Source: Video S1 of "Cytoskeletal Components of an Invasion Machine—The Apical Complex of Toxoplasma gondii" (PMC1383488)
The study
The authors partially purify the cytoskeleton of the apical complex, a group of structures at one end of the parasite Toxoplasma gondii, list its proteins by mass spectrometry, and express several of them as fluorescent fusions in live parasites.

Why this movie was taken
It follows one of these proteins, dynein light chain (TgDLC), in live parasites given the calcium ionophore A23187, which raises calcium inside the cell. Transgenic parasites express EGFP-TgDLC (green, epifluorescence). They grow inside vacuoles, two per vacuole, in a monolayer of human fibroblasts; the host cells are not fluorescent and cannot be seen. Filming begins when ionophore is added to the medium. Images are 2 s apart, at room temperature, 288 s in total. The file opens with a title card carrying drawings of the parasite. An orange arrow marks one parasite, which is also cut out, rotated to a constant orientation and enlarged in a box at upper right. Scale bar 3 µm (main view).

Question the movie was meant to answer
Where is the EGFP-TgDLC signal in live parasites, and what, if anything, changes in the signal and in the parasites' shape, position or behaviour after ionophore is added?

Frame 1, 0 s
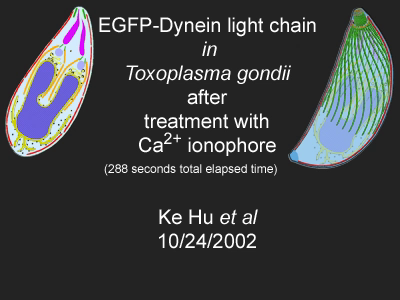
Toxoplasma gondii is a crescent-shaped intracellular parasite built around a polarized cytoskeleton, which the title-card drawings lay out. One drawing shows cortical microtubules fanning back from the apical end beneath the pellicle, with the conoid, a small barrel of tubulin fibres, at the tip. The other cuts through the cell to show club-shaped secretory organelles converging on that tip. Its U-shaped nucleus, with a lobe entering each of two internal scaffolds, indicates a parasite building two daughters inside itself.

From other work, a rise in parasite calcium triggers microneme secretion, conoid extension and actin-myosin gliding, which together drive egress from the host cell and invasion of a new one. A23187 bypasses upstream signals by raising calcium directly. Dynein light chain is a small dynein subunit that also binds other proteins, so EGFP-TgDLC marks where this subunit sits and does not by itself report motor activity. The experiment asks whether that location includes the apical complex, and whether the signal moves or changes as calcium activates the parasite.

No living parasite is shown yet, only the card, so resting signal, shape and position within the vacuole remain unknown; the drawings are schematics, not evidence of this protein's location.

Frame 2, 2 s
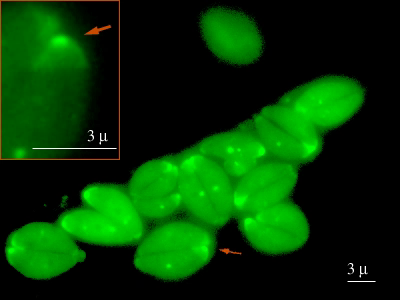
In these first seconds after ionophore addition the parasites still look intracellular and quiescent. Most sister pairs lie pressed side by side in compact ovals, with a thin dark seam where their surfaces meet, so this frame serves as the near-resting baseline.

EGFP-TgDLC is already concentrated at the apical end before any visible response. In the arrowed parasite, a bright spot sits at the very tip, where the conoid should be, above a fainter cap that ends at a fairly sharp posterior edge. That edge suggests the cap is anchored to the cortex rather than freely diffusing. The rest of the protein fills the cell body as a diffuse, probably cytosolic pool.

Many parasites also carry a discrete spot deeper in the body, and one shows two close together. These are probably centrosomes or spindle poles, the pair perhaps duplicated for division, though no second marker confirms this. No calcium response can be judged yet.

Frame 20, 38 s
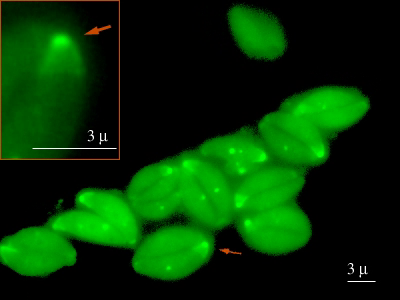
The parasites have begun to change shape but have not left their vacuoles. For about the first 22 s the arrowed parasite's apex keeps its broad dome, so the response starts after a lag; by 38 s it has narrowed to a steeper cone. The EGFP-TgDLC cap narrows with it, its base shrinking from roughly 2.0 to 1.65 µm, while the tip spot sits slightly farther ahead of the cap's rear edge. Because spot and cap deform together and both persist, the protein is probably held on the apical cytoskeleton rather than recruited there by calcium. Conoid extension would fit, but a change in tilt or focus could contribute and the conoid itself is not resolved.

Several other pairs also become more tapered, turning from ovals into lemon shapes, so the response is not unique to one cell. Sisters stay paired, and the deeper spots remain. The isolated pair shifts about 2–3 µm as a unit, without its members separating, which suggests movement of the vacuole or host cell rather than gliding.

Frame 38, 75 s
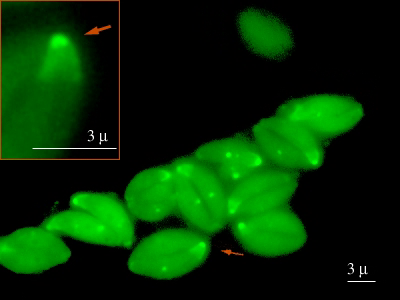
The arrowed parasite's apex keeps lengthening while both sisters remain in the vacuole, so the response is still a change of shape rather than motility. The distance from its EGFP-TgDLC tip spot to the cap's rear edge grows gradually from about 1.2 to 1.4 µm, while the base narrows only a little more, to about 1.5 µm. A spot advancing ahead of a persistent cap is what conoid extension would produce if TgDLC sits on the conoid, although a slow change in tilt could add to it.

A second parasite in the cluster supports this reading: its spot now stands out more clearly at the end of a narrower cap. Deeper spots hold their places, so there is no sign of TgDLC moving between compartments.

Pairs look more lens-shaped, but none separates or glides. The cluster drifts together by well under a micrometre, while the isolated pair moves the other way and blurs, probably from host-cell movement and loss of focus rather than loss of protein.

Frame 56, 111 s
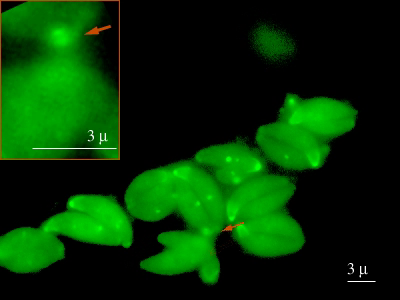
The arrowed pair has switched from slow reshaping to active movement, probably the start of egress. By 93 s a small knob projects ahead of the arrowed parasite's bright EGFP-TgDLC band, with the cap still behind it. This step favours conoid extension over the slow tilt considered earlier, and suggests that TgDLC rides on the conoid. Within the next 12–18 s the pair loses its oval outline. The two posterior ends splay apart, the arrowed apex advances 1–2 µm toward the neighbouring pair, and a blunt lobe about 3 µm long, probably the sister's front, pushes out sideways.

By 111 s the arrowed tip spot sits beyond a narrow neck, perhaps where the parasite squeezes through a membrane, although the membranes are invisible. Its cap blurs into the body, more likely through overlap and defocus than protein release.

At the far end of the cluster, another parasite extends a spot-tipped projection from about 105 s. Most other pairs remain closed, so the response is asynchronous, as expected if each parasite crosses its calcium threshold separately.

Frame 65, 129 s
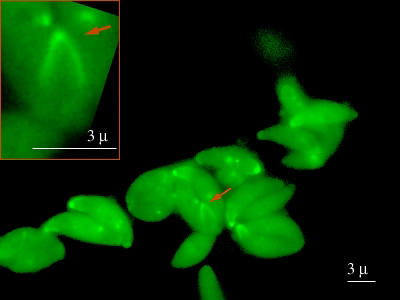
The arrowed pair is now breaking apart as its members move in different directions, consistent with motile egress. The sister squeezes through a narrow neck by about 121 s, and by 129 s it is separate and heading away, showing a tapered end. The arrowed apex creeps at under 0.1 µm/s until about 117 s, then speeds up to roughly 0.2 µm/s, advancing about 3 µm in all across the undisplaced neighbouring pair, so it probably passes above or below them. Its body narrows at a nearly fixed place as it moves through, suggesting an opening in an unseen membrane; actin-myosin gliding is the likely motor.

EGFP-TgDLC stays on the moving apex: the cap returns as a clear inverted V about 1.7 µm long, supporting defocus or overlap rather than release earlier. The tip spot stands out less by 129 s, from conoid retraction or a focus change. The two spots just ahead belong to the neighbours.

At the cluster's far end, the spot-tipped projection reaches about 3 µm and an adjacent pair splays open by 121 s. Other pairs remain closed.

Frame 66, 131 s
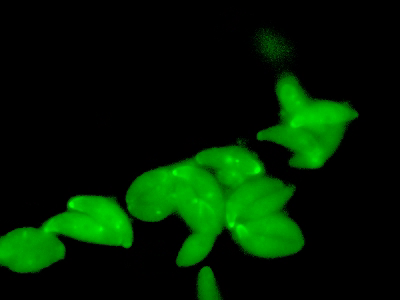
The arrowed parasite is still moving forward, and its rear now shows it. In 2 s the posterior end draws in by about half a micrometre toward the narrow neck, while the EGFP-TgDLC cap shifts ahead by roughly 0.3 µm. Both steps are close to the earlier speed of about 0.2 µm/s. The neck itself hardly moves, so the body is sliding through a fixed constriction rather than simply stretching, as expected if actin-myosin motility pulls it through a membrane opening that cannot be seen here.

The cap persists as an inverted V, so TgDLC remains on the apical cytoskeleton during movement. The enlarged view ends here, so whether the conoid is still extended can no longer be judged finely.

In the far cluster, the blunt end beside a bright spot pulls in by about 0.7 µm, probably another parasite starting to move. The sister's visible end barely shifts, and most other pairs and their spots are unchanged.

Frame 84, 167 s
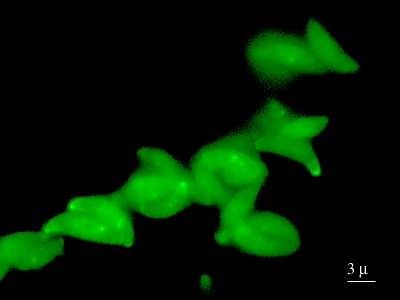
Egress has become widespread, and parasites now break out of several vacuoles within seconds of one another. The arrowed parasite's rear draws in by nearly 4 µm by 143 s, supporting passage of the whole body through an opening. The last micrometre or so slows to about 0.1–0.2 µm/s before it disappears among the other parasites by about 161 s, and overlap then hides its identity.

In the far cluster, the parasite whose blunt end was pulling in emerges on the opposite side. Its deep EGFP-TgDLC spot travels with it at roughly 0.3 µm/s, so the spot belongs to a structure held inside the body. It curves as it leaves and its front blurs, suggesting movement in depth, probably by actin-myosin motility. Another parasite enters from outside the field from 143 s.

A crescent left behind barely moves yet keeps a sharp tip signal and cap, so TgDLC retention at the apex does not depend on movement. The central pairs lose their ovals after about 155 s, while one neighbouring pair and a pair at the opposite end of the cluster stay closed: responses remain asynchronous under shared ionophore exposure.

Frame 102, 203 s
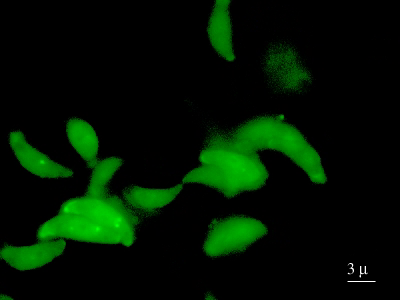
Egress has given way to free movement: the central vacuoles empty within about 20 s, and their parasites disperse as separate crescents at roughly 0.5 µm/s, about twice the earlier emergence speed. This is probably actin-myosin gliding with less confinement, although substrate and host membranes are invisible. One central body with paired spots does not disperse.

Travel is apex-first where polarity is clear. One parasite crossing toward the closed pair at the opposite end of the cluster leads with a sharp EGFP-TgDLC tip and cap at 185 s, and another emerges behind a capped cone at 191 s. The gliders curve and leave in different directions, so no shared flow carries them. A deep spot remains visible in the leftmost escaper; weaker caps elsewhere may reflect motion or focus.

Two full-length bodies meet at a thin point and advance together, either tethered or following the same path. The oval with a central seam now shows only one clear body, so its sister may have left or overlapped. The closed pair keeps its apical caps and deep spots unchanged, and the slow crescent still barely advances: calcium does not drive every parasite equally.

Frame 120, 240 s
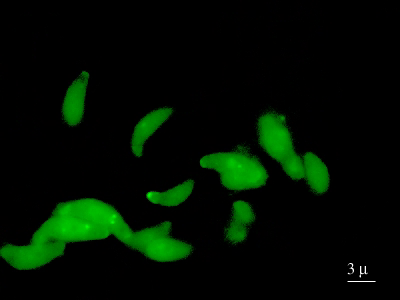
Parasites keep dispersing, and the bodies joined at a thin point now look tethered rather than merely following one path. Until about 215 s the partner pulls away while the small crescent is dragged roughly 3 µm, tail-first relative to its bright EGFP-TgDLC tip. The contact then breaks, and the crescent creeps back about 1 µm. In other work, sister parasites stay linked at their posterior ends through a residual body [PMC9103881], a plausible tether.

The partner probably emerges on the far side of the central body, where by 228 s a dumbbell-shaped body stands free, perhaps squeezed at an unseen membrane. Another parasite comes into view on the opposite side between 205 and 207 s, already 5–6 µm long behind a blunt bright tip, so it probably rose into focus rather than emerging at that moment. It pauses until 222 s, then glides along a curve at about 0.3–0.7 µm/s, as if its rear had been held back.

The nearly stationary crescent keeps its sharp cap, so apical TgDLC persists after egress. The closed pair at the end of the cluster keeps its seam and deep spots; the narrow extension beside it is probably the parasite that slid across it.

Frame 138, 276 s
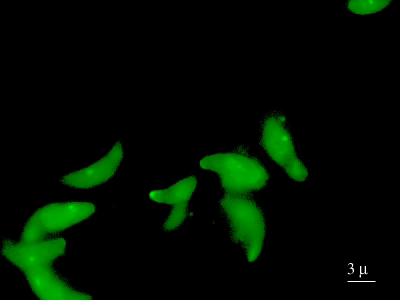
The last pair still showing a seam now breaks open, so even its late responders egress. From about 246 s one sister slides out, its deep EGFP-TgDLC spot accelerating from roughly 0.2 to 0.5 µm/s, and the seam vanishes. The other sister holds nearly still only until about 256 s, then follows the same way, about 2.3 µm by 270 s and 1.9 µm more by 276 s. Its paired spots stay close together and move with the body, as expected if they are anchored, perhaps on duplicated centrosomes.

Free parasites keep gliding, probably on actin-myosin. The leftmost carries a faint spot at its trailing tip at 240–260 s, opposite the bright apical tip that leads at 258 s. In other work EGFP-TgDLC also marks the basal complex [PMC2816694], so this is probably a third, posterior site. The parasite then curves around, reaching about 0.8 µm/s in the last 6 s; circular gliding is a standard *Toxoplasma* movement [PMC4711953]. Another glider crosses the nearly stationary crescent and appears to continue toward the dumbbell-shaped body, though overlap blurs their identities. The parasite beside the rightmost bodies vanishes by 252 s, probably leaving focus.

The stationary crescent keeps its bright apex and the central bodies barely move, so the calcium response remains uneven.

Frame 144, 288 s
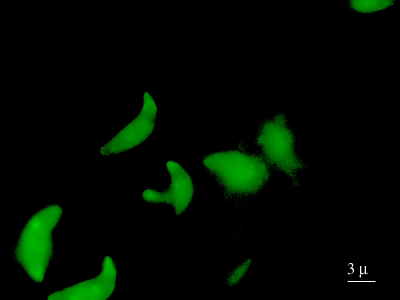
The parasites keep dispersing to the end, and in the left group three overlapping bodies come apart. One separates within about 4 s, then bends its pointed end away from its body axis. Another, the sister with paired spots, slides about 4 µm, its deep EGFP-TgDLC signal moving with it.

The lone glider advances at roughly 0.5 µm/s, probably still on actin-myosin. A parasite also leaves from beside the lower central body, its bright tip leading at about 0.4 µm/s. At 284 s the two parts span about 10 µm, longer than the 8–9 µm of a single free parasite, and the part left behind has its own spot, so this is more likely one parasite parting from another than a single body with a waist. The leaving one then shrinks to a sliver, probably by moving in depth. Another parasite slides across the small crescent, whose apex stays nearly in place.

The spots and caps of the central and rightmost bodies fade between 284 and 288 s as those bodies blur, while the left group sharpens, which indicates a focus shift rather than TgDLC release. Over the whole movie, calcium elevation is followed by apical extension, egress and gliding, with no clear relocation of TgDLC from the apex or deep spots. The movie does not test whether TgDLC drives any of these steps.

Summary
*Toxoplasma* leaves its host cell by pushing out its apical conoid and gliding, which in other work follows calcium-driven microneme secretion and actin-myosin activity. Here, ionophore raises calcium directly. At 2 s the sister parasites lie paired in closed ovals, with EGFP-TgDLC already at the apical tip and cap, in deeper spots and diffusely through the body. After a lag of about 22 s the arrowed apex narrows, and to 75 s its tip spot moves ahead of the cap. A knob projects by 93 s, probably the extending conoid. The arrowed pair splays by 111 s and separates by 129 s, each body squeezing through a narrow neck. Egress spreads to other vacuoles by 167 s. Around 185–203 s freed crescents disperse along curves at about 0.5 µm/s, probably by actin-myosin gliding. The last seamed pair opens from about 246 s, while a few parasites barely move. Fading at 284–288 s fits focus loss.

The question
The movie answers this partly. Location is clear at cell scale: EGFP-TgDLC marks the apical tip, a cap behind it and discrete deeper spots, above a diffuse pool (2–75 s). One glider also shows a faint spot at its trailing tip (240–260 s), where other work places TgDLC in the basal complex [PMC2816694]. Placing it on the conoid, centrosomes or basal complex is inference here, because no second marker is present. The signal shows no clear relocation: the tip spot moves ahead of the cap as the apex lengthens (38–93 s), and apical signal and deep spots travel with moving bodies (129–276 s). Shape change, egress and dispersal are clear (93–288 s). Without an untreated control, the movie cannot prove that ionophore caused them, nor does it test TgDLC function.

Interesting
First, parasites narrow at a nearly fixed place while sliding through it at about 0.2 µm/s (117–143 s), then move roughly twice as fast once free. The neck could be a tight membrane opening that resists exit. I am fairly confident about the constriction, less about the cause. Labelling vacuole and host membranes, or using perforin-deficient parasites, would test it.

Second, two bodies joined at a thin point moved together until about 215 s, one dragged tail-first before contact broke. A residual posterior connection may survive egress; a small fluorescent blob at the shared posterior end of one resting pair at 2 s could be such a residual body. Confidence is moderate, since overlap obscures identities; a residual-body or membrane marker would help.

Third, responses differ by minutes under shared ionophore. Paired deep spots occur in one member of the last seamed pair and in the central pair, part of which never disperses. Calcium uptake or division stage might set the delay. The asynchrony is clear, but the division link rests on two vacuoles. Imaging calcium with centrosome and daughter-bud markers across many vacuoles would separate these explanations.

